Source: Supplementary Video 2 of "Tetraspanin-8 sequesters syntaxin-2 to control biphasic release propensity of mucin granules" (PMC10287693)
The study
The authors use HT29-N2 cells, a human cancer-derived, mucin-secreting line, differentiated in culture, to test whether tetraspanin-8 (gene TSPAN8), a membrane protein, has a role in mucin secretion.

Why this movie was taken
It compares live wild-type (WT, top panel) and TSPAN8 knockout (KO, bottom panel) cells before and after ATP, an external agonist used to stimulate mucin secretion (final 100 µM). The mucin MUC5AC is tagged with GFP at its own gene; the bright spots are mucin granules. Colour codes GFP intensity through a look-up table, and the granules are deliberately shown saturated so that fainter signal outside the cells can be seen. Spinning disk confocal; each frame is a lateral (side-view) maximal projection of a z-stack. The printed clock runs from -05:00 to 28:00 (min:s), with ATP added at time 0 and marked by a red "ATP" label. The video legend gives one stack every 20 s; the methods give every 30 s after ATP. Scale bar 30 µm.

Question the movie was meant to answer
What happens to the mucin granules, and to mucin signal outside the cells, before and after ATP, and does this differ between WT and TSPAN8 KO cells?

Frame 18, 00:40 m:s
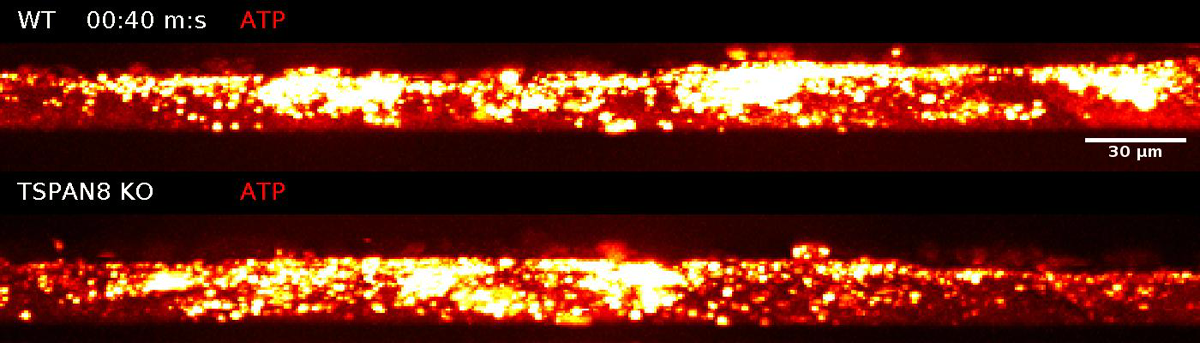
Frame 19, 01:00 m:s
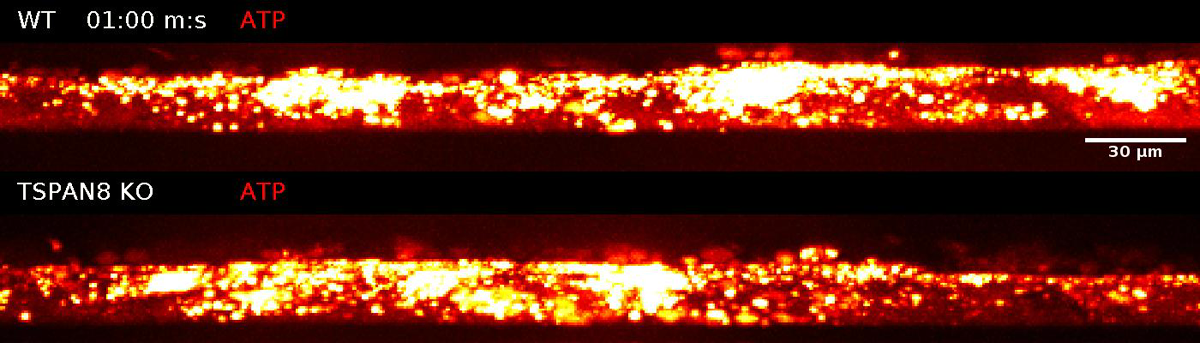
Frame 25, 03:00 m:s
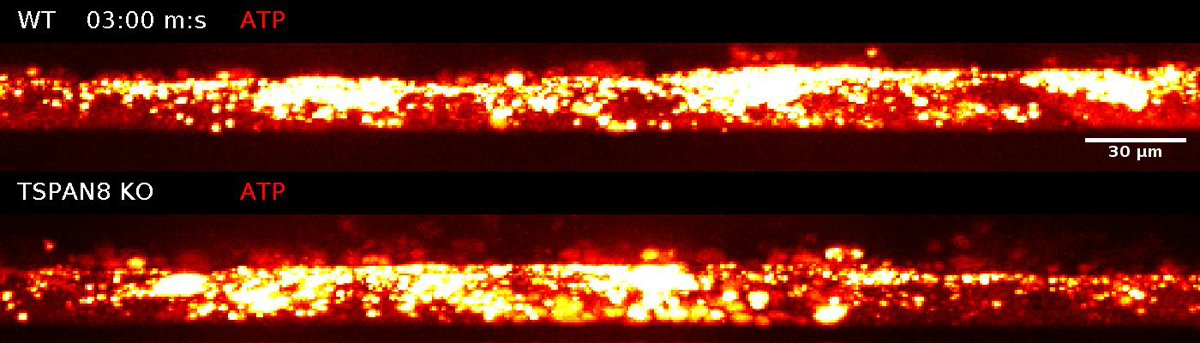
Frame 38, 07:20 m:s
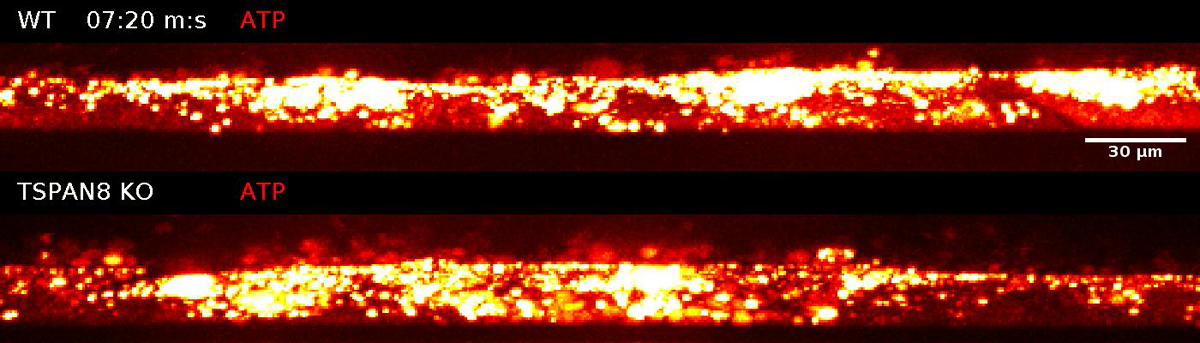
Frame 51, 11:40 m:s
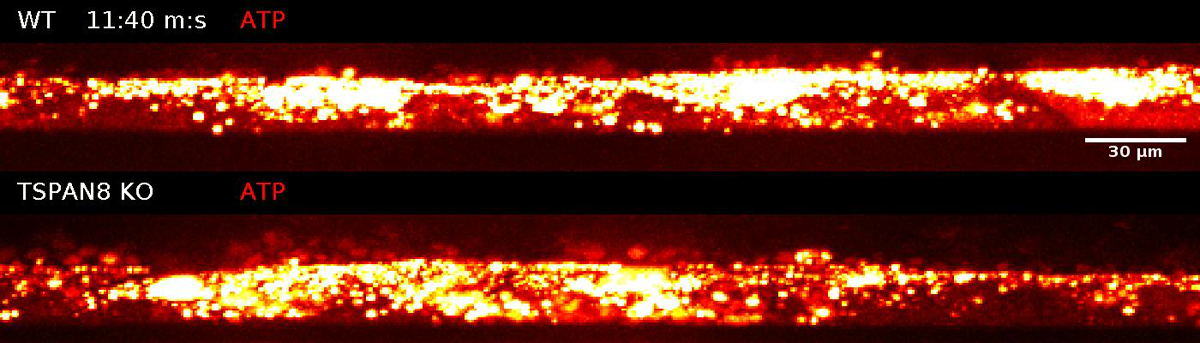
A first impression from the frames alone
ATP shifts the apical side of the layer sideways by many micrometres while basal granules hardly move. Seen: the KO twin-lobed body is nearly still before ATP. It starts to move sideways between 00:40 and 01:00 and is displaced by roughly 9-10 µm (my estimate from the scale bar) by about 03:00-04:20. The apical granule cluster beside it moves the same way by less, while a basal granule nearby moves only 1-2 µm. The small WT surface body also shifts by roughly 8-10 µm over the same minutes, while a basal granule pair at the other end of that layer stays in place. Known: a calcium rise can activate actomyosin in epithelia. Inference: ATP may cause an apical contraction or shear as well as granule fusion. The notes reported only about 1 µm of flattening. Such a contraction could squeeze granules and pockets between cells and contribute to release and to the apparent merging. Drag on loosely attached bodies when ATP is added is the main alternative, although the slow build-up over minutes argues against a single push.

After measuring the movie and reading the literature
ATP makes the cell layer's top slide sideways
Within about a minute of adding ATP, the upper part of a layer of mucus-secreting human cells slid sideways by several micrometres over a lower part that moved much less (2 of 2 side views), and 2 of 3 top-view fields drew together for many minutes; what drives this was not tested.

First, what could not be tested: no movie here has a vehicle addition, an actin, myosin or membrane marker, or an inhibitor, so the cause of the movement is inferred.

What is seen is firm. After ATP the top of the layer slides sideways over a base that moves much less, in 2 of 2 side-view panels. The KO twin-lobed body is nearly still before ATP, starts to move between 00:40 and 01:00 and is displaced 34 px at its peak. The WT body moves 35 px the other way. The first reader missed that the KO body returns by about 11:40; the WT body does not.

Granules inside the layer show it too. Apical-over-basal shear rises from about 2 px to 10-13 px in an 11-frame window at ATP. In WT the two sides move toward each other, so the apical layer converges by about 3.5%, with no measurable basal convergence. In KO, patches move in different directions and there is no net strain.

In top view, sustained areal shrinkage follows ATP in 2 of 3 fields: about 4% in Video 1 and 8% in Video 3 WT within 16 frames. In Video 3 KO it is brief and gone by frame 31; that field is a crop of the same KO field. The 1 unstimulated field stays at zero, and a synthetic 6% contraction is recovered as 6.6%. Two cautions: Video 1 was already shrinking slightly before ATP, and the Video 3 WT shrinkage is mostly along one axis.

The printed scale bar is doubtful. Video 3's bar and the Methods pixel size suggest that '30 um' is really about 13-16 um, so the bodies probably move 4-6 um rather than 10.

An active apical contraction is the best explanation, at about 50%. ATP contracts Xenopus epithelia through P2Y2 and myosin II, and induced apical constriction in MDCK has similar timing and depth asymmetry. But those cells grow taller, and no height rise is seen here. Deflation through granule and fluid loss over an anchored base predicts the same depth grading and remains a serious rival. In KO, swollen bright bodies appear and vanish beside the moving body in step with it.

The source passages and Fig. 2 that I checked do not describe the movement, and ten searches found no report of it in this cell line. It is a new setting for a known kind of response. With one KO field, no WT/KO difference can be claimed.

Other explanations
1. Passive deflation, about 30%: granule loss (20% in the first minute by the paper) and ion/water loss shrink the cells; with an anchored base the top would also move most, so depth grading does not separate this from contraction. For: areal shrinkage without height rise. Against: KO movement reverses while the paper reports continued release.
2. Local pushing by swelling bodies, about 12%, mainly KO: large bright bodies appear beside the KO twin body at frames 18-24 and the largest is gone by frames 44-52, as the body returns. This fits the KO timing well. Not evident around the WT body.
3. Fluid drag or mechanical/dilution effect of adding 0.2 ml to 1.8 ml, about 8%. Against pure drag: opposite directions within one layer, minutes-long build-up, intracellular granules moving. For a part in the surface bodies: they move about twice as far as apical granules below. Not excludable as a trigger without a vehicle control.
4. Stage drift, focus or tracking error: excluded as main cause. Same measure gives about 0 in the unstimulated field and recovers a synthetic -6% as -6.6%. Saturation and projection still limit absolute values.

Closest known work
Nearest: PMC12516192 (opened by keyword; abstract): extracellular ATP causes transient supracellular contraction of Xenopus embryo epithelia through P2Y2, F-actin and myosin II. Same: agonist, transience, sheet scale. Differs: frog embryo epithelium, mechanism tested there. Left as new: the movement in a human mucin-secreting layer, during granule release, with apical-over-basal shear.
PMC9474505 (opened by keyword): optogenetic apical constriction in MDCK; reversible, basal area largely unchanged in groups, inward velocity peak at 2 min, neighbours displaced about 1.3 um. Differs: light trigger, cells get taller.
PMC3667631 (opened by keyword): same cell line, ATP-evoked Ca and MUC5AC release; no tissue movement in passages returned.
PMC6167051 (opened by keyword): same line, 100 uM ATP; no contraction in passages returned.
PMC13244296 (opened by keyword): MLCK and Ca in MDCK apical flatness at steady state.
PMC7278945 (abstract only): MLC phosphorylation as a marker of perijunctional ring contraction.

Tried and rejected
First tracker box for the WT body missed it; replaced by a centroid. One-way apical shift: rejected, directions oppose in WT. Net apical contraction in KO: not found. Video 3 WT to Video 2 WT match: failed (NCC 0.21). KO edge blocks 0-1 may be tracking failures and were not used for the direction claim. Overall frame-to-frame residual speed is not lower in the unstimulated field (about 0.7-0.8 px against 0.45 before ATP in the ATP field); only the coherent strain separates them. Window size 24 to 48 px: Video 3 WT -7.4 to -4.9%, Video 1 ATP -4.7 to -4.9%, unstimulated +0.1%. Videos 4-6 are z-stacks without ATP and were not opened.

